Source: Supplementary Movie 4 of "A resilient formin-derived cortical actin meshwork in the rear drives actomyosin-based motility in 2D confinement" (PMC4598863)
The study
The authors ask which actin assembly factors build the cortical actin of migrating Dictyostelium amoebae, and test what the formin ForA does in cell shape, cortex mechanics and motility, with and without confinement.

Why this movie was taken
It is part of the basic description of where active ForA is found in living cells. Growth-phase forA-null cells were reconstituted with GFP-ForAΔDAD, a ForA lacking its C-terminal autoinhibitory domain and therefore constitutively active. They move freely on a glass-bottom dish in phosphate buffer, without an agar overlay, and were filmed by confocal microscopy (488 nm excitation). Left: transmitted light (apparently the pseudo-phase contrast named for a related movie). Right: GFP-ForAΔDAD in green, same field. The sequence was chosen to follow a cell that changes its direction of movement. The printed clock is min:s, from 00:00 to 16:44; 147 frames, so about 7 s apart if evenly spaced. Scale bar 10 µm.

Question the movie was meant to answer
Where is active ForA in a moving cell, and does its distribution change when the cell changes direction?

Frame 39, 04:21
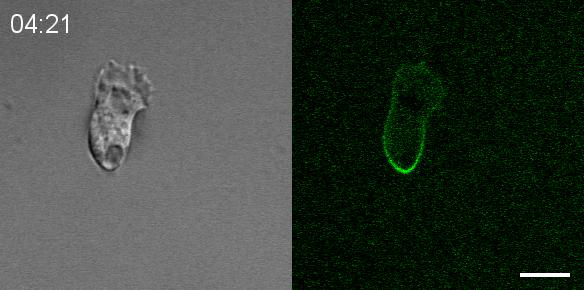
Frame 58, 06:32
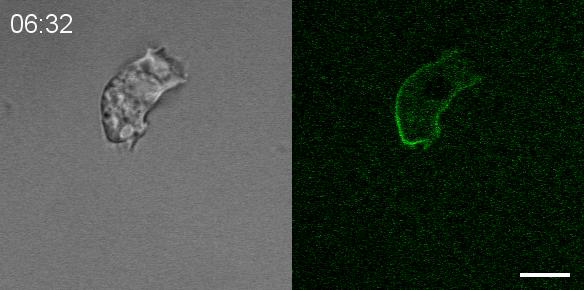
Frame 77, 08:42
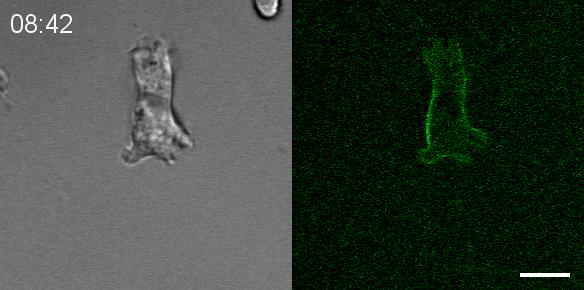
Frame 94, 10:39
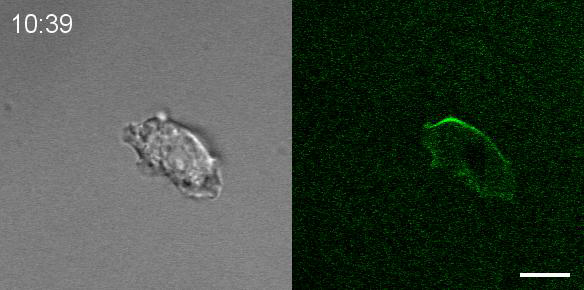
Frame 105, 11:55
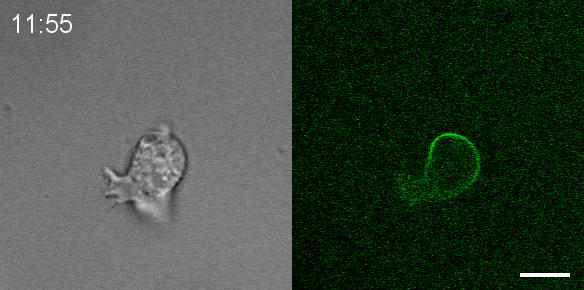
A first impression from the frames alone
Active ForA rims a former front within one or two frames of the switch from spreading to withdrawal, then strengthens. Seen: four separate margins with weak or diffuse GFP-ForAΔDAD gain a thin continuous rim within about 7-15 s of stalling or starting to withdraw. The rim brightens over the next 30-60 s as withdrawal proceeds (strong cap by 10:26-10:39, joined border by 14:47). Known: this construct lacks its DAD lock, so DAD release cannot explain the switch. Inference: a front-specific signal probably excludes ForA, and its loss exposes a site the protein can occupy quickly. The two-step course (thin rim, then cap) suggests recruitment followed by consolidation, with cortical compression as the alternative for the second step. The background gives no kinetics for this switch.

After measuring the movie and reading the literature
Active formin rims a pseudopod as it withdraws
In one crawling amoeba, and in one event in a second movie, an always-active cortex-building protein that is weak at growing edges lined every abandoned protrusion examined (5 of 5), after a delay that varied from under 15 seconds to more than half a minute.

Active ForA marks and builds the rear cortex. The question is how soon it returns to a margin that stops being a front. Tests of the cause (FRAP, membrane marker, lipid or Ras sensor, 1 s sampling) cannot be run on these movies, so only the rim and its rough timing are seen; the mechanism is inference.

All four named margins in this cell gain a rim after withdrawal, but only two (A and C) within one or two frames. The left lobe and the front cleft do so at frames 26-28 and 116, although both showed similar or half-size contrasts briefly before withdrawal. The lower lobe brightens clearly about 20 s after its furthest extension, then climbs from 36 to 69 units over four frames. The original front fails the claimed timing: its tip is clearly rimmed only 35-48 s after withdrawal begins, though its sides were rimmed before. Pooled points exceed their pre-switch level only after about 20-35 s, correlate weakly with velocity, and have weak rims at the fastest retraction. No plateau separates a thin rim from a cap; the course is gradual.

One event in Supplementary Movie 3 agrees: a failed rear protrusion loses its rim and regains most of it in two frames as it collapses, but its edge had receded slowly beforehand without a rim. Full-length autoinhibited ForA shows no rim at any edge velocity, which makes a purely optical cause unlikely. Display rescaling exists; ratios allow for it.

The best account is return of rear-type membrane. The paper shows that C2 binds PI(4,5)P2, is needed but not sufficient, and that myosin II and actin binding are not required for rear placement. DAD release cannot be the switch in this construct. In the original front, the upper margin gains share of signal while the interior dims for a time, which favours recruitment; compression and lateral spread remain open, and the outward refilling in Supplementary Movie 3 keeps the latter alive.

The paper already reports the relocation in this very cell (Fig. 1c, Supplementary Fig. 2c), plots intensity against displacement for three cells (Fig. 1d) and shows a restored rim (Fig. 1b). Rear proteins Teep1 and PTEN return to membrane in comparable ways; one formin paper could not be opened. What is left is a modest, variable delay in one cell and one supporting event.

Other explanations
1. Compression or folding of membrane and cortex on a shrinking margin (0.2 as main cause; may contribute to the late climb). For: brightening during continued withdrawal in B and D. Against: net share gain in B; fastest retraction has the weakest rims, though thin-lobe tracking may cause the latter. Not excluded.
2. Lateral spread from neighbouring rimmed cortex (0.15, overlaps with 1). For: Supplementary Movie 3 refills row by row from the adjacent cap over frames 43-46; lobe sides in B are rimmed before the tip. The same order would follow if withdrawal itself swept that way. Against: C appears within one frame between two weak lobes.
3. Optical: thin out-of-focus lamella replaced by a taller in-focus wall (under 0.1 as sole cause). Lamellae do flatten and thicken, but full-length ForA shows no rim.
4. Noise or display scaling (under 0.05 for the late rims; larger for the first-frame onset, since pre-withdrawal contrasts in A, C and D reach similar values).

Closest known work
Nearest: PMC4598863 (source, opened): same construct and cell, same relocation and intensity/displacement relation. Left as new: only the event-aligned delay and gradual climb at four margins of one cell plus one event.
PMC8855053 (opened by keyword): rear protein Teep1 behaves like Pten, leaves protrusions, leaves the membrane 5-10 s after chemoattractant and returns in about 30 s; similar class and time scale, different protein and stimulus.
PMC3199247 (opened by keyword): PTEN re-enters as actin waves retract; PI(4,5)P2 reporter 1.72-fold higher behind a retracting wave; no formin, latrunculin-recovering cells.
PMC6203803 (opened by keyword): PIP3 suppresses PTEN membrane binding; mechanism analogue.
PMC7725310, PMC7465517 (opened by keyword): pseudopod stop kinetics and forAEH-null phenotype; no ForA imaging at the stop in passages read.
PMC6397521 (not available): formin paper unread, so prior description there cannot be excluded.

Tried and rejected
Automatic masks usable to about frame 115 only. Rim-minus-inner on narrow lobes reaches the opposite wall; tip-band ratio used beside it. Straight-line kymographs left the moving lobes; qualitative only. The pooled dip to 0.6 at the switch and the weak rims at fastest retraction may come from selection or tracking of thin lobes and were not read as biology. Two-step course rejected: no plateau. The full-length control used an assumed pixel size for its speed bins; its lack of a rim does not depend on it.

